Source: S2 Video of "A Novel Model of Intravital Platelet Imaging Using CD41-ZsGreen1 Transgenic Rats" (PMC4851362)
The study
The authors made transgenic rats in which the green fluorescent protein ZsGreen1 is expressed under the rat CD41 promoter, to label megakaryocytes and platelets. They film platelets in arteries of living, anaesthetised rats after chemical injury, with or without the antiplatelet drug prasugrel.

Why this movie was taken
It is the vehicle-treated (no drug) example; a companion movie shows a prasugrel-treated rat. Two hours after oral vehicle, the exposed left saphenous artery of a male rat was injured by a 1 × 1 mm filter paper soaked in 10% FeCl3, applied for 3 min. Green is ZsGreen1 fluorescence from platelets; other cells and the vessel wall are not labelled. Single panel, spinning-disk confocal, 20X objective, focused at the widest part of the vessel. Images were acquired every 1 s for 25 min, starting 5 min after FeCl3 application; the movie file may not keep every image. The printed clock (h:min:s) runs from about 1 min 51 s to 24 min 55 s in the usable frames; add 5 min for time after FeCl3. Scale bar 100 µm.

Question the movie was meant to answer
How does platelet fluorescence in the FeCl3-treated artery behave over time without drug, and where in the field?

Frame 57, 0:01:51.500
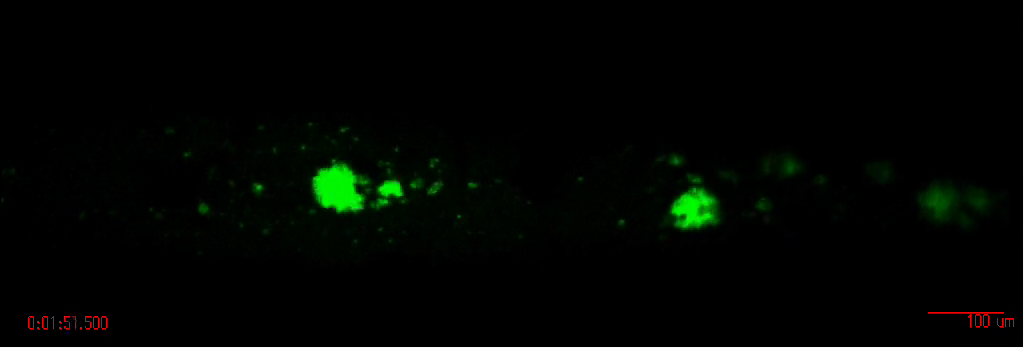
Platelets in this rat saphenous artery have already gathered into large, separate aggregates about 7 minutes after FeCl3 was applied. ZsGreen1 marks them because the CD41 promoter drives it in megakaryocytes, which pass the protein on to the platelets they shed; red cells, fibrin and the wall stay dark. CD41 is integrin αIIb, but the signal reports where platelets are, not whether they are activated.

Normally, intact endothelium keeps platelets quiescent as they flow past. In other work, FeCl3 injures the vessel through oxidative and red-cell-dependent effects, promoting adhesion and thrombin generation. Released ADP, acting through P2Y12, then recruits more platelets, and activated αIIbβ3 links them through fibrinogen. Prasugrel's active metabolite blocks P2Y12, so this vehicle-treated rat shows the response with that amplification intact.

Two dense masses, each roughly 60 µm across, lie well apart within the vessel, far larger than a platelet of a few micrometres. Smaller clusters and specks, probably small aggregates or single platelets, surround them, while the blurrier clusters near one end probably lie outside the focal plane. Platelet signal is therefore patchy, with no continuous plug filling the lumen at this plane. One frame cannot show whether the masses are anchored, growing or being carried by blood.

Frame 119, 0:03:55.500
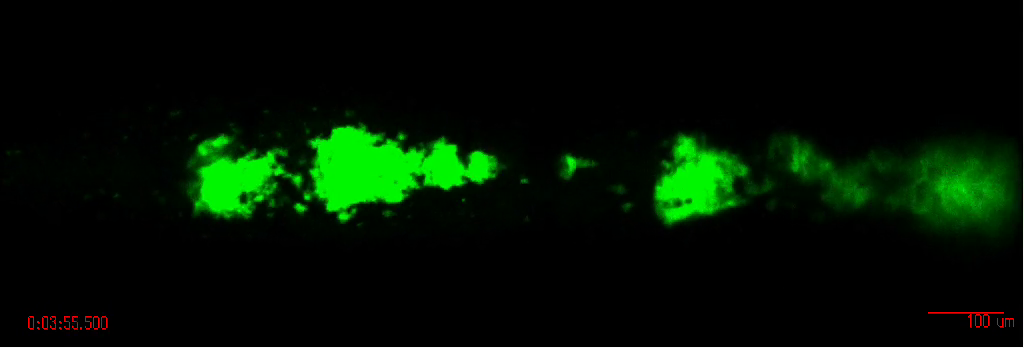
Platelets are building thrombi faster than flow or embolization removes them, and the large masses are evidently anchored, which settles the earlier question. Over two minutes the largest keeps one edge almost fixed while it widens and joins its neighbouring clusters into a chain about 240 µm long. A small cluster beside it becomes a new mass roughly 110 µm across. The other sharp mass also enlarges, and the out-of-focus platelet signal beyond it spreads and brightens.

Growth is lopsided, mostly toward the blurrier end. That may be downstream, where a thrombus shelters arriving platelets from shear, but flow direction is not shown. The steady enlargement fits recruitment through released ADP, thromboxane and thrombin, with αIIbβ3–fibrinogen bridges holding platelets together; none of these is imaged.

The largest mass now spans much of the apparent lumen width, yet gaps remain along the vessel, so complete occlusion is not shown. Its signal is saturated, so area reports growth but brightness cannot report packing.

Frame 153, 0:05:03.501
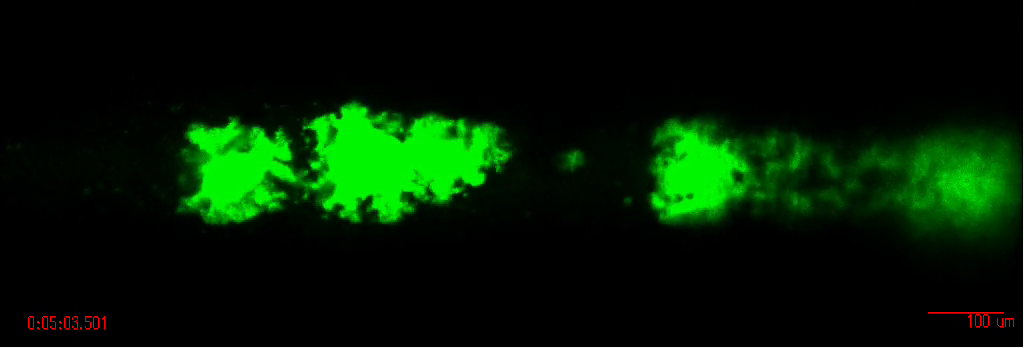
The platelets are running two processes at once: the large thrombi keep growing while smaller masses are lost abruptly. Beyond the far thrombus, an out-of-focus clump roughly 70 µm across is present at 4:03 and gone at 4:07. The small cluster between the large thrombi swells to roughly 60–75 µm by 4:39, and four seconds later no signal is left there; a faint one returns at the same site by 4:47 and is regrowing by 5:03. Its neighbours stay sharp and in place, so embolization is more likely than a focus shift, although neither departure is seen. Blood was probably still exerting enough drag to tear weakly held platelets away, while the same site stays adhesive and captures new ones.

The chain has filled in to form one mass about 260 µm long, with ragged projections toward both sides of the lumen, and the mass beside it also widens. Growth is now largely crosswise, so the earlier lopsidedness was not a lasting pattern. Each large thrombus probably narrows the channel considerably, but at this plane the unlabelled wall and dark gaps still leave occlusion unproven.

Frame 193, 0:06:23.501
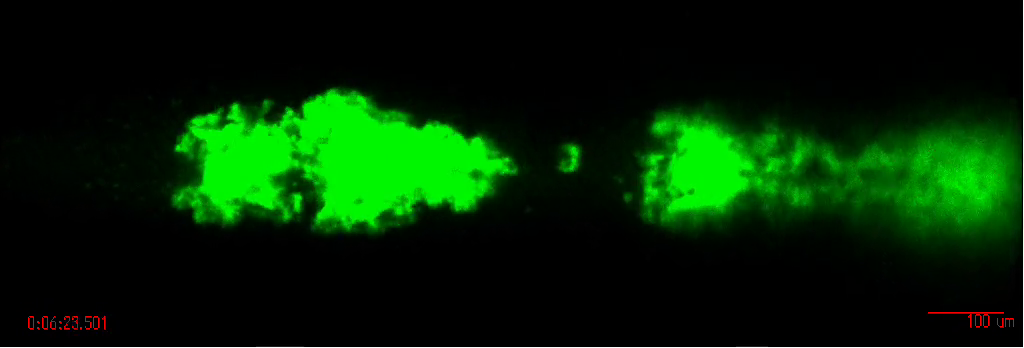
Platelets are now joining and consolidating the two neighbouring thrombi while the small cluster beyond them repeats its cycle of growth and loss. Strands of platelets bridge the gap until the thrombi touch across much of it, leaving a notch on one side. The largest thrombus widens from about 155 to 190 µm, but gains little length.

Its clefts close by about 5:43 and its ragged outline becomes a smoother wedge, one shoulder drawing inward before roughening again. Shear trimming, infilling and actomyosin contraction, which in other work tightens platelet aggregates, could each contribute; signal saturation also hides small internal gaps.

The small cluster regrows to roughly 60 µm by 6:07, bulges toward the far thrombus, then loses more than half its area between 6:15 and 6:19, as a small clump beside the far thrombus's corner briefly enlarges. Its neighbours hold position. This second loss strengthens the embolization reading and suggests blood still passes that site, arguing against stable complete occlusion. The bulge and the wedge's taper both point toward the far thrombus, which may therefore lie downstream, though flow direction remains unproven.

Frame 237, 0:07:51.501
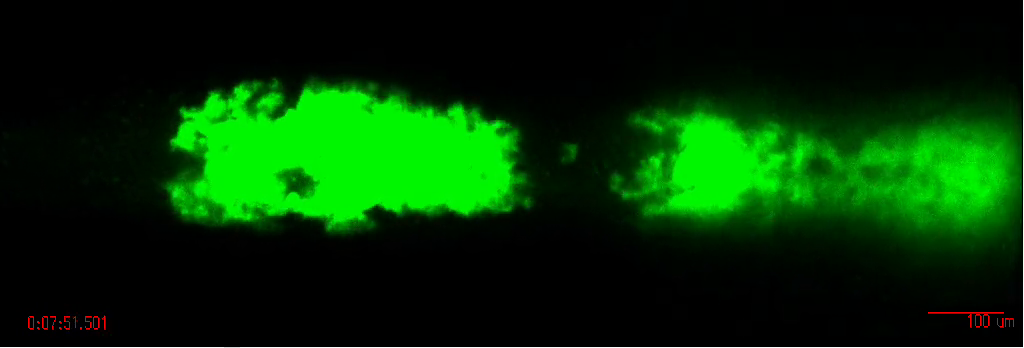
Platelets have now fused the two neighbouring thrombi into one mass about 460 µm long and are broadening its tapered end. By about 7:07 they seal the side notch between the thrombi, enclosing an unlabelled pocket that persists; it could hold plasma, red cells or fibrin. At the tapered end, a cleft opens by 6:55, is bridged by 7:19 and is nearly filled by 7:51. That end roughly doubles in width to about 130 µm, while the widest part stays near 190 µm. Before 3:55 a faint platelet haze outlined a lumen of about that width here, so the thrombus now spans nearly the whole lumen at this plane and the wall probably limits it.

The small cluster does not regrow this time; its remnant shrinks over nearly 90 seconds, so the growth-and-loss cycle has at least paused. The broadened thrombus may be reducing platelet delivery there, though gradual erosion is also possible. The far thrombus extends ragged projections into the gap, so platelets remain adhesive there. Flow is probably reduced, but the unlabelled gap cannot show whether it has stopped.

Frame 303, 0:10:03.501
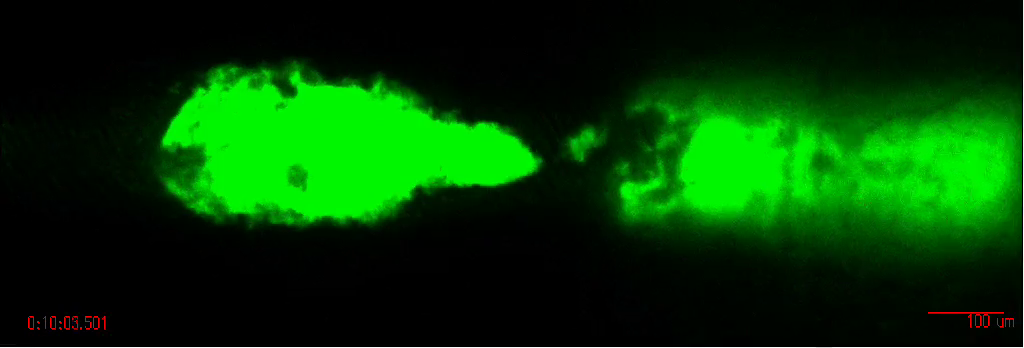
Platelets are remodelling the fused thrombus: its tapered end is slimmed into a smooth point while the opposite end fills in. The flanks of the tapered end become a faint, ragged fringe by about 8:35, and most of that fringe is gone by 8:55. As the fringe goes, platelets form a strand from the end to the small gap cluster, firm at 8:47–8:51 and gone at 8:55; a strand from the far thrombus approaches at 8:47 without closing the gap. The end narrows from about 125 to 80 µm, passing through a rounded knob before forming a point by 10:03.

Its tip advances slightly, so simple shrinkage does not explain this. Shear probably strips loosely held platelets, with contraction possibly helping. In other work, P2Y12 blockade dissolves an outer, occluding shell but spares a stable core (PMC8619398); packing is not measured here. The streamlined outline hints at continuing flow, though detached fragments are not seen.

At the other end, strands merge into a smoother front, while the enclosed pocket shrinks. After the strand is lost, the small cluster regrows to roughly 50 µm, mostly after 9:47, so platelet supply there was not permanently cut off. The far thrombus extends strands around unlabelled spaces, but a gap still separates the large masses.

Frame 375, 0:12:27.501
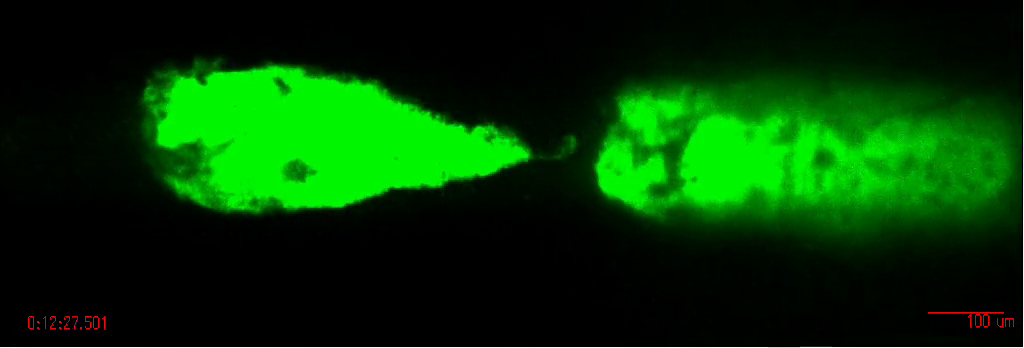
Platelets are now building the far thrombus toward the gap, while the largest thrombus sheds its loose fringe and is reshaped into a cone. Between 10:11 and 10:19 the fringe on one flank shifts about 50 µm toward the tip, then partly merges with the body; a clump on the other flank is lost between 10:35 and 10:51. This displacement favours blood drag toward the far thrombus over uniform contraction, although contraction may still tighten the body. Platelets also seal over a notch on one flank and form a new fringe at the blunt end. The older enclosed pocket stops shrinking.

The far thrombus's separate strands thicken and merge, most clearly after 11:39, into a rounded front about 30 µm further into the gap, though unlabelled spaces persist behind it. Platelet capture there therefore continues, probably still amplified by ADP.

The small cluster collapses a third time between 10:11 and 10:15, leaving a hook joined to the large thrombus's tip by a thin strand. That link persists, with the hook swelling briefly near 12:03, so platelets, perhaps with unlabelled fibrin, tether it.

Beyond the far thrombus, the out-of-focus signal drops abruptly at 10:19–10:27, then fades further. The abrupt part is too fast and too local for bleaching, so platelet loss or altered focus is likelier; bleaching may add to the slow part.

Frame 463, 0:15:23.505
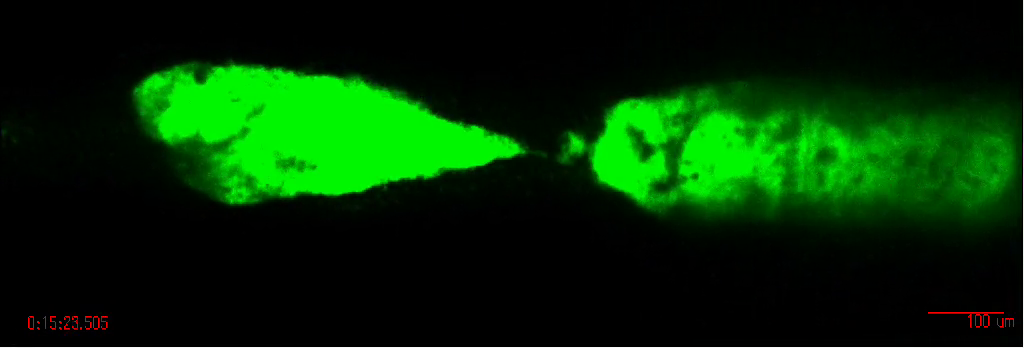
Platelets are repeatedly gathering in the gap and then joining or leaving, so the two large thrombi are linked briefly without fusing. From 13:15 to 13:31 a ragged, faint bridge reaches from the large thrombus's tip to the far front. By 13:39 it is gone, leaving that front smooth and roughly 10 µm further forward. A hook then regrows by 14:23, a cluster abuts the far front from about 14:31, and by 15:23 a small cluster stands almost separate again, with little lasting gain by the far front. Some platelets from the first bridge may therefore have been captured by the far thrombus, but the second cluster was not clearly retained; the same material cannot be tracked. The pattern still favours flow toward the far thrombus. The tip's tether is no longer continuous.

The large thrombus narrows by about 15–25 µm across its middle, and one flank of its blunt end dims as a cleft opens. Its other corner fills into a rounded lobe. Contraction, shear loss or slight tilt could explain the slimming. The far thrombus densifies at its front but becomes mottled behind, through platelet loss, bleaching or focus change.

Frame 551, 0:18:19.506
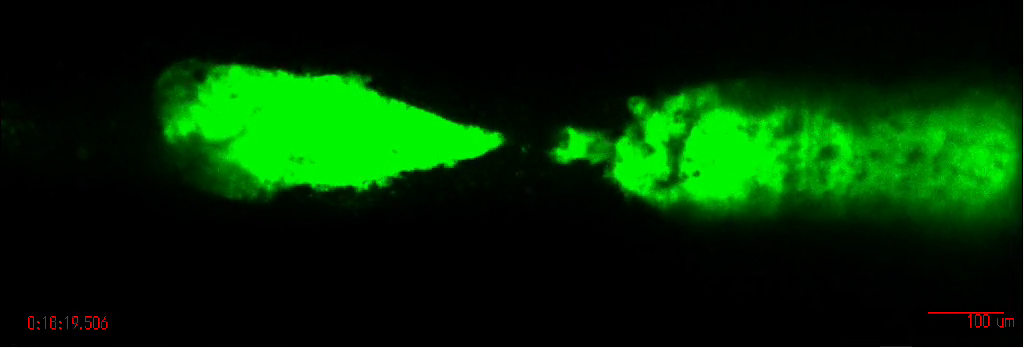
Platelets are now being lost or pulled inward at the edges of both large thrombi, while new ones still collect in the gap. From 15:31 they build an almost continuous chain from the large thrombus's tip through the gap cluster to the far front; at 15:47 its tip end is parting, and by 15:51 the large thrombi are separate again. This second short-lived bridge shows that platelets can span the gap but do not hold there.

The large thrombus shortens gradually from about 515 to 450 µm, its tip drawing back about 30 µm and its blunt end about 40 µm. Contraction could do this, but the blunt end's rounded lobe also dims, pointing to platelet loss or tilt out of the plane. A nodule on one flank grows by 17:19 and is gone by 17:51, so attachment there remains weak.

The far thrombus's front recedes about 25 µm and turns scalloped while structures behind it stay put, so drift is unlikely and the earlier advance was not permanent. After the chain is lost, the gap cluster dwindles until 16:51, then regrows and joins that front through a fainter bridge. Blood therefore probably still delivers platelets here, some 23 minutes after FeCl3.

The far, out-of-focus signal brightens again, so bleaching alone cannot explain its earlier fading.

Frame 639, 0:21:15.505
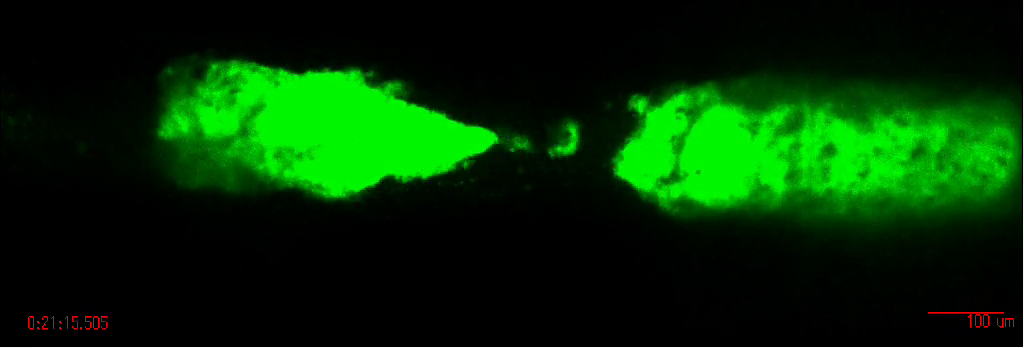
Platelets are still arriving and being lost around the large thrombus's tip, about 26 minutes after FeCl3, while its body returns to roughly 450 µm long. The tip broadens from 19:19, sends out ragged outgrowths and a cluster, and by 20:27–20:31 meets the gap hook, which itself reaches close to the far front. By 20:39 the connection is gone, the hook briefly appearing thicker, and the tip is pointed again by 21:15, with a fresh faint clump beyond it. Return to the same cone suggests that shear removes loosely held platelets from a firmer body, some perhaps caught by the hook. A knob on one flank also comes and goes, whereas the opposite flank's bulge partly fills in and smooths.

The gap cluster loses its bridge to the far thrombus by 18:47, yet its crescent stays in place. A strand extends toward the far thrombus at 19:47, then disappears, consistent with flow that way. Wall attachment or unlabelled fibrin probably anchors the crescent.

The far front fills in, narrowing its cleft. The large thrombus's blunt end becomes dimmer and more mottled; platelet loss is possible, but the far region's sharper texture suggests that tilt or focus contributes.

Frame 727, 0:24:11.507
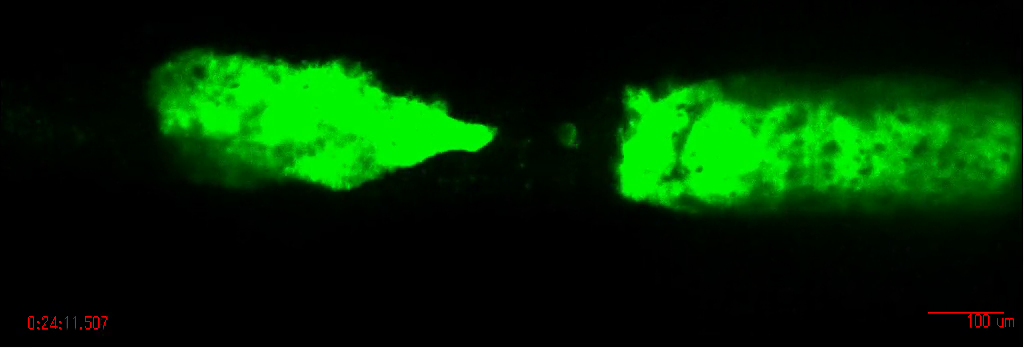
Platelets are holding the two large thrombi in place about 29 minutes after FeCl3, while capture and loss continue at their edges. The large thrombus keeps its roughly 450 µm length, but its tip is reworked: clumps string out to the gap crescent at 21:31–21:35 and are lost by 21:39, and a lobe beside the tip grows by 22:43 and is gone by 23:11, leaving a narrow, hollowed neck. A shoulder on the other flank then rises and partly recedes. Loosely attached platelets are probably still being sheared away.

The gap crescent extends a strand toward the far thrombus at 22:15–22:43, supporting flow that way. It swells again at 23:35–23:55, as the far front pushes out a ragged projection nearly 20 µm toward it; by 24:11 the projection is gone, the front is nearly straight and the crescent is a faint remnant. Platelet capture there is late and short-lived.

Dark patches open inside the large thrombus's previously saturated core, spreading mainly after 23:30, with specks in the far thrombus too. Its outline barely shrinks and its edges stay as sharp, so neither wholesale dissolution nor a large focus shift is likely; bleaching, slight tilt, local platelet loss, or leakage of ZsGreen1 from damaged platelets are possible. Without drug, the platelet masses persist, though never visibly as one continuous plug.

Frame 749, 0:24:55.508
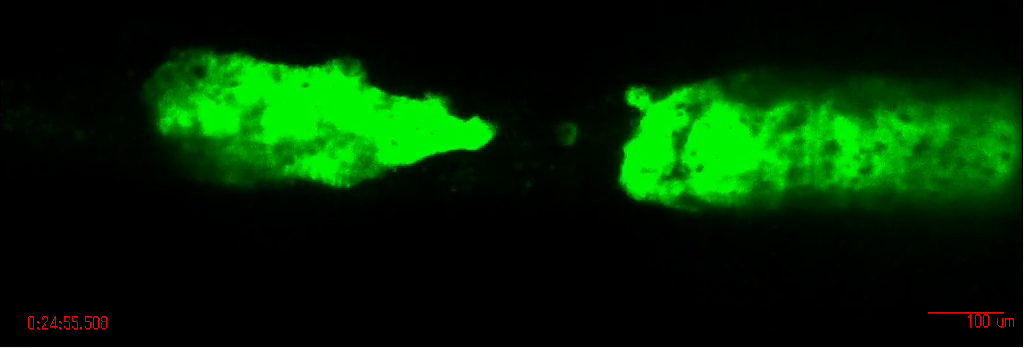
Platelets still hold both large thrombi in place nearly 30 minutes after FeCl3, but the edges keep turning over. The far thrombus's nearly straight front becomes hollowed beside one corner: a dent visible by 24:31 deepens to roughly 15–20 µm, leaving a rounded knob about 30 µm across on a narrow neck. The cleft behind stays put, so local platelet loss is more likely than drift; contraction could also draw the margin inward.

The large thrombus keeps its roughly 450 µm length and pointed tip, while one flank loses its fine fringe and becomes smoother, consistent with shear trimming. Its core becomes slightly patchier, with the same unresolved causes. Specks beside the tip come and go, probably small platelet clusters, and the gap remnant brightens briefly at 24:39–24:47 before fading, so capture there is now weak.

Without drug, platelets thus built large, lasting thrombi at preferred sites, with unstable margins and a persistent unlabelled gap. Occlusion remains unproven, and P2Y12's contribution requires the prasugrel comparison.

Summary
Injury exposes adhesive and clotting signals, and flowing platelets adhere, activate and recruit others (known from other work). ZsGreen1 reports platelet location, not activation. By 1:51 (about 7 minutes after FeCl3), platelets had formed two dense, separate masses of roughly 60 µm, with scattered clusters. Both stayed anchored and enlarged, while smaller masses vanished within about 4 seconds (after 4:03 and 4:39). By 6:23 the larger had joined its neighbour, and the pair fused into one 460 µm thrombus by 7:51, about as wide as the lumen outlined earlier by faint platelet haze (190 µm). Growth then gave way largely to remodelling: platelets slimmed its tapered end into a point by 10:03 and a cone of about 510 µm by 12:27, probably through shear trimming, with contraction possible. The far thrombus advanced toward it, then receded by 18:19. Between them, a small cluster repeatedly grew and shrank, and bridges formed across the gap near 13:27 and 15:43 but broke within seconds, suggesting continuing platelet delivery and embolization. After 18:19 the large thrombus stayed near 450 µm long, apart from a brief outgrowth to the gap hook at 20:31, while its edges turned over. Mainly after 23:30 its core became patchy, but both thrombi persisted at 24:55.

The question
Partly answered. Without drug, platelet fluorescence expanded from patches (1:51) to large saturated masses (6:23), was broadly sustained with changing outlines (12:27, 18:19), and remained extensive but patchier at 24:55. It concentrated in two fixed regions: a sharp thrombus at one end, and a far thrombus grading into blurred signal at the other. The gap between them was about 165 µm at 6:23, 85 µm at 12:27 and 165 µm at 24:55, so it never closed lastingly. Location and persistence are clear. Platelet amount, occlusion and flow are not, because signal saturates, one plane is shown, and blood and wall are unlabelled. The patch position is unmarked. The companion prasugrel movie shows only small, separate clusters at matching times, consistent with P2Y12-dependent growth, but it is one rat each and display scaling may differ.

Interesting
1. Platelets repeatedly accumulated and were lost at nearly the same gap site (6:23, 12:27, 18:19, 24:55). A local adhesive anchor, such as von Willebrand factor or fibrin, may hold them weakly. Recurrence is certain; the anchor is a guess. Label both proteins, and track fragments and flow with faster volumetric imaging.

2. The ragged thrombus became a smooth cone between 6:23 and 12:27, then slimmed and shortened by 18:19. Loose fringe moved about 50 µm tipward within 8 seconds near 10:15, so shear toward the far thrombus probably strips a loose shell, while platelets may contract the remainder. The reshaping is clear, shear moderately likely, contraction less certain, and tilt may contribute. Combine z-stacks and flow tracers with local myosin inhibition after thrombi form.

3. The saturated core turned patchy, mainly after 23:30, while its outline barely shrank and its edges stayed sharp. Platelets could be dying and leaking ZsGreen1, or leaving locally, but bleaching or slight tilt is equally plausible. Confidence in any cause is low. Add a second platelet-surface label and annexin V, take z-stacks, and compare thrombi imaged rarely with those imaged continuously.

